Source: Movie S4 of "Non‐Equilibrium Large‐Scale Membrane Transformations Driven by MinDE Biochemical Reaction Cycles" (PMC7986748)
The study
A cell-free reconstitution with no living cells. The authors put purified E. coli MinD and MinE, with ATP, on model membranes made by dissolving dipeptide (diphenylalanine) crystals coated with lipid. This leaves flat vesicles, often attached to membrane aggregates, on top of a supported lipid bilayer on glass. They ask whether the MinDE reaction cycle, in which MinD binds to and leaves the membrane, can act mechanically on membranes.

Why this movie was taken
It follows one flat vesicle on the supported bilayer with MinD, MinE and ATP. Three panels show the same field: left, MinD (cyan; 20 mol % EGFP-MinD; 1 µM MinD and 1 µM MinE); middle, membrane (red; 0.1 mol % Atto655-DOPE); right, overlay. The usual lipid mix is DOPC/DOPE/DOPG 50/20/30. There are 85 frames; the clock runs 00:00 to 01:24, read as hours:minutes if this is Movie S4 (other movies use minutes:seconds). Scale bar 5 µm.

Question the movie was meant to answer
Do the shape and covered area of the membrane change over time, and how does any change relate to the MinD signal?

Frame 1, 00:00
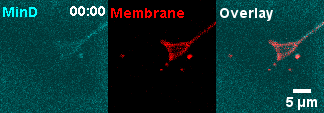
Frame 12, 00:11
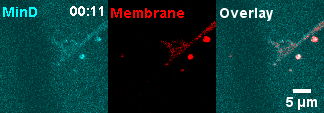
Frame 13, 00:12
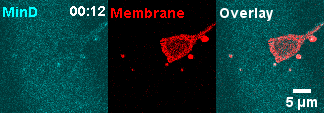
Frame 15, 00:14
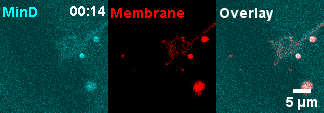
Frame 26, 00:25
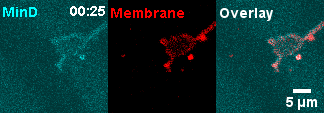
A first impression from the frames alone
One immobile speck seems to last the whole movie, first as a target for an arm, then as a corner, then buried inside the sheet. Seen: a speck lies just beyond the lower corner in frames 1, 10 and 13. An arm reaches it and ends in a knob by frame 20, and the lower corner stays there in frames 26-39. From about frame 59 to 85 a compact patch sits under the sheet at the same field position, to within roughly 0.5 µm by eye, while the outline changes around it. The earlier notes treated these as separate features. Inference: this may be a fixed contact between vesicle and supported bilayer, or a defect, which would make it a direct candidate for the pin needed to rectify reversible MinD-driven motion into lasting spread. A second fixed speck below the strand-side edge was touched by the sheet at frame 65 but was isolated again by frames 68-73, so not every speck captures membrane.

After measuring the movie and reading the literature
Spreading membrane covers a speck that stays put
In one movie a tiny membrane speck stays at the same spot while a protein-driven membrane sheet reaches and covers it; whether the speck holds the sheet was not shown, and in a protein-free movie three of four such specks also stayed in place under a spreading sheet.

What cannot be settled comes first: contact imaging, lipid exchange and fast tracking are needed to call this speck a pin, and none is possible here. The only pinning test available, retention, gave no clear advantage.

A flat membrane sheet spreads over a supported bilayer as MinD and MinE oscillate. The first reader noted that a small speck persists below the sheet, becomes its corner and is buried. For this one speck the observation holds. In seven early frames it sits at (58.3, 63.8) pixels; in twelve frames from 59 to 73 the patch sits at (58.6, 64.6), 0.23 µm away, against reference shifts of 0.4-0.7 pixel. In frames 75-85 it is 0.6 pixel from its start. It is a local bright spot in 85% of frames 59-85, matched only by two other fixed spots, although a few sheet features rival it in shorter windows. It outshines angle-matched positions beside the neighbouring bud in 11 of 11 frames. Chance replacement is about 1% by my estimate. Frames 14-58 remain an inference from position, since the speck merges with the corner.

The first reader's second speck joins the sheet at frame 65 and is joined in 21 of 21 later frames at two thresholds (17 of 21 at the strictest), so a clear release is not supported. The brightest speck touches or nearly touches the sheet for much of the movie, so its capture cannot be dated.

The pin idea is untested as a mechanism. Membrane beside the speck stayed covered in 76% of later good frames against 72% elsewhere, with overlapping quartiles. Arm tips move on, from a median of 2.1 to 13.0 pixels away by frames 40-58. The join to the sheet also fails in several frames at a middle threshold. On the other side, the speck's excess brightness roughly doubles once covered while an outside speck does not change; this may mean added layers, fusion or gathered lipid. One-minute sampling could miss a brief hold.

In the protein-free movie, three of four isolated specks stay bright in place when overrun, above the 95th percentile of 601 control positions; two of the four are close neighbours. Persistence under a sheet therefore does not require MinDE.

Figure 2d of the paper shows this vesicle with the speck and later patch, without comment; the text credits general adhesion. The nearest opened paper on pinning, PMC5102442, concerns ruptures at contacts between stacked bilayers. What remains new is a description of one covered speck. Best reading, about 80%: stationary lipid debris overrun in place.

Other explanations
1. S is an adhesion or fusion point that holds the sheet and rectifies growth: about 12%. For: the arm tip lies near S in frames 1-19 (median 2.1 px, partly because S itself is merged), arms fork near S in frame 46, S lies at or near the lower edge in 59-73, and its excess brightness rises. Against: no clear retention advantage (0.76 versus 0.72), the tip moves on to a median of 5.6 px (20-39) and 13.0 px (40-58) from S, and specks remain in place without protein too. 2. The early speck leaves and another patch takes its place: about 4%. For: frames 14-58 do not track it independently and other persistent spots exist. Against: 0.23 µm coincidence. 3. A fold or bud of the sheet: about 3%; other buds move or vanish, but a few sheet spots persist for 12 frames. 4. Camera or display artefact: about 1%; the speck dims with focus as the rest does.

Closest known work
PMC7986748 (opened): the same vesicle; spreading rectified by adhesion in general, no individual contact. PMC5102442 (opened, passages): nearest on pinning; discrete pinning sites between stacked spreading bilayers, presumably calcium bridges, where ruptures nucleate. Same: local contacts between stacked membranes. Different: inferred contacts, rupture, no Min proteins and no overrun speck. PMC12378535 (abstract only): adhesion-driven vesicle motility on supported bilayers. PMC7474073 (abstract only): geometric pinning of lipid phases. What remains as new is only the description of one stationary speck being covered by a MinDE-driven sheet; searches 27-29, 33, 34, 37 and 38 found no report of it.

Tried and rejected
Low-threshold coverage merges S with the sheet from frame 1 and cannot date capture. The first retention comparison included dim frames; replaced by good frames, though its annulus was first covered over frames 1-27 and includes glow from S, which would favour retention. The first hot-spot map also counted rims. The first list of S3 specks included strands and other non-isolated objects; replaced by isolated specks with controls. Withdrawn from my first version: that the bright speck stayed uncaptured for about 70 frames, that the second speck joined at 63-68 (it is 65), and a chance of coincidence 'well below 1%'.

